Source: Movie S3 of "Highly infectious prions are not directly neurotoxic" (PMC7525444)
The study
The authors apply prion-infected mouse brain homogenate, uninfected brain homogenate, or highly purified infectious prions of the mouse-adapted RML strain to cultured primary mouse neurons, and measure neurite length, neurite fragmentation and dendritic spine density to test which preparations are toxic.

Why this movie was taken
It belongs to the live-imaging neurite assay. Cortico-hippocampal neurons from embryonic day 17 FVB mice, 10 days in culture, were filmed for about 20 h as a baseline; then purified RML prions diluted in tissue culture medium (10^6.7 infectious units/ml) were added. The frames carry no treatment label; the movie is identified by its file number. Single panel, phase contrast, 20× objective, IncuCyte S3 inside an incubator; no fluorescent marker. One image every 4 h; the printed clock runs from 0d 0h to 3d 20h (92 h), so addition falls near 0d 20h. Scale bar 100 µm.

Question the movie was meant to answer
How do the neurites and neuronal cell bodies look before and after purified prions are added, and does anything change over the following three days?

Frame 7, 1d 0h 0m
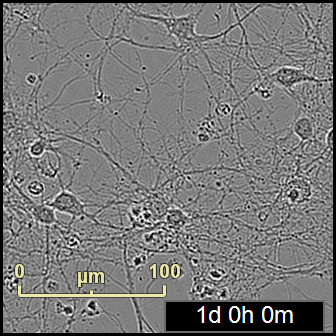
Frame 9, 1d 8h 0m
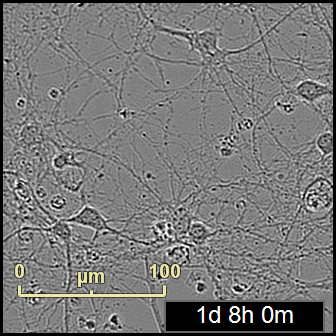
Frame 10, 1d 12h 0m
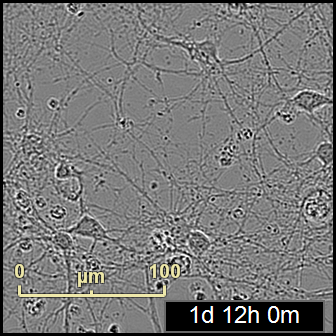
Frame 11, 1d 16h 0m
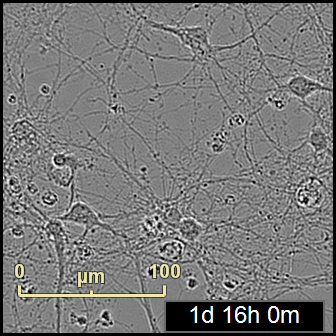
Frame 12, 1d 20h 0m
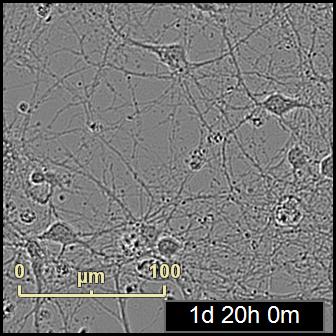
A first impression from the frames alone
Several separate cells become rounded and vacuole-rich within about 12 h of the probable addition while neurites stay intact. Seen: the body above the angular neuron is ballooned by 1d 0h, the right-edge cell rounds and fills with vacuoles or granules between 1d 4h and 1d 8h, the left soma is vacuolated when it returns at 1d 8h, and the cluster's oval body becomes distinct around 1d 4h. The notes treat these one by one as turnover; together they bunch soon after addition. Known: vacuolation is a hallmark of prion disease, but it normally takes much longer to develop, and adding medium can itself stress cells. Inference: a brief response of a vulnerable subset to handling or treatment that spares neurites. Labels and drift make some onset times uncertain, and there are few cells.

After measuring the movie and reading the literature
A few cells fail around treatment time
Around the time purified prions are added one cell balloons and two other bodies change, but two of the four reported cells were already changing beforehand and similar ballooning occurs in a prion-free control movie, so ordinary cell loss or handling is likelier than a prion effect.

The tests that would settle cause - a medium-only movie, knockout neurons, blind scoring of many fields, a viability dye - are not available. What follows is one field, scored by eye.

The claim is that several cells become rounded and vacuole-rich within 12 h of adding purified prions while neurites stay intact. I registered the frames and followed the four named bodies. One of four does this clearly. The right-edge cell is a flat soma at the start, gains a dark inclusion at 24 h, is a vacuole-filled ball at 32-36 h and later fragments. It was already granular at 12-20 h, although its main shape change came after addition. The small soma above the angular neuron rounds up in baseline; what appears at 24 h is a thin-walled sac beneath it. The oval body's inclusion is visible by 16-20 h. The soma left of the angular neuron does not vacuolate but fades at 52-60 h; a different left-edge body changes somewhere between 20 and 32 h, out of view. Frame 7 also shows higher texture across the field, exaggerating jumps there.

Of nine dated events, three fall in 20-32 h against about 1.2 expected (P about 0.11, rough, window chosen afterwards). That neither proves nor excludes bunching.

In prion-free Movie S2, two adjacent neurons intact at 20 h are round bodies at 24 h, one ballooned with a dark inclusion, and a third soma gains a dark body. So this appearance does not require prions. S2 did receive brain homogenate, so it is not a handling-only control, and its own bunching argues against pure background. By eye, S4-S6 show no clear cluster. Against my reading, an automated measure rises after addition in S3 and S6, both given purified prions, and not in S2, S4 or S5; it also misses the visible S2 events, so I do not rely on it.

Best guess: ordinary cell loss, possibly nudged by the treatment step. Seen are the shapes and times; cell death, cell type and handling are inferred. The nearest paper opened shows swelling death after fresh supplement-free Neurobasal, but how liquid was added here is not stated. Prion vacuoles in cultured cells are reported at about 75 days.

Figure 2, the figure for this experiment, plots neurites and spines, not soma vacuolation. Figs 1 and 4 were viewed; Figs 3, 5 and S1-S3 were not viewed as images. The source's conclusion on neurites is not challenged.

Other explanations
Acute prion-specific vacuolation (about 0.06). For: right-edge ballooning, sac and left-edge body at 20-32 h; metric rise in S3 and S6. Against: baseline start, similar morphology in prion-free S2, no clear cluster by eye in S4 or S6 at the same titre, and reported prion vacuoles in cultured cells at about 75 days. Not excluded.
Non-prion constituent of the pRML preparation (about 0.06): same evidence, cannot be separated here.
Glia or macrophages swollen with debris (about 0.1): some bodies sit among debris and no cell-type marker exists; the right-edge body does track back to a flat granular soma that later fragments.
Visibility bias from drift, overlay and the sharper frame 7 (contributes alongside any of these): applies to the oval body, the left-edge body and the f7 jumps, but not to the right-edge ballooning at 32-36 h.

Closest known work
Nearest: PMC3182245 (opened). Fresh supplement-free Neurobasal kills about half of DIV12-15 hippocampal neurons in 4 h with acute swelling, blocked by D-APV. Same: medium family, maturing neurons, swelling. Differs: full supplement-free exchange, postnatal cells, far more death, no prions. It is a possible cause, not a shown one.
PMC9184462 (passages opened): same assay; uninfected homogenate has low non-specific neurotoxicity. Differs: fixed 72 h end point, no onset times.
PMC8518562 (passages opened): vacuoles in RML-infected Gt1 cells at 75 dpi. Differs: weeks, established infection.
PMC3609765 (abstract only): PIKfyve inhibition vacuolates and kills hippocampal neurons. Differs: a drug.
Left as new: only the time course of a few ballooning bodies in one field, which establishes no new phenomenon.

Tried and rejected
Newly textured area per frame, all six movies, mean baseline then f7-9: S3 2.8 to 6.5 (all from f7 = 17; later frames reach 10-11), S6 3.5 to 9.0 (later single frame 33), S1 2.7 to 21.3 (toxic event found, 53 at f8), S2 16.2 to 14.5, S4 50.0 to 44.7, S5 41.5 to 25.0. It goes against me in S3 and S6. It misses the S2 events I can see and follows motion in S4/S5, so neither its rises nor its nulls are relied on.
S2 window texture (50, 52, 59 at f6-8) shows only a small rise at a visible event, so this measure is insensitive too.
Diameters by threshold and ring fit failed; size is by eye. Raw-intensity registration of S2, S4, S5 failed, redone on texture.
Rejected: that all four bodies vacuolate after addition.

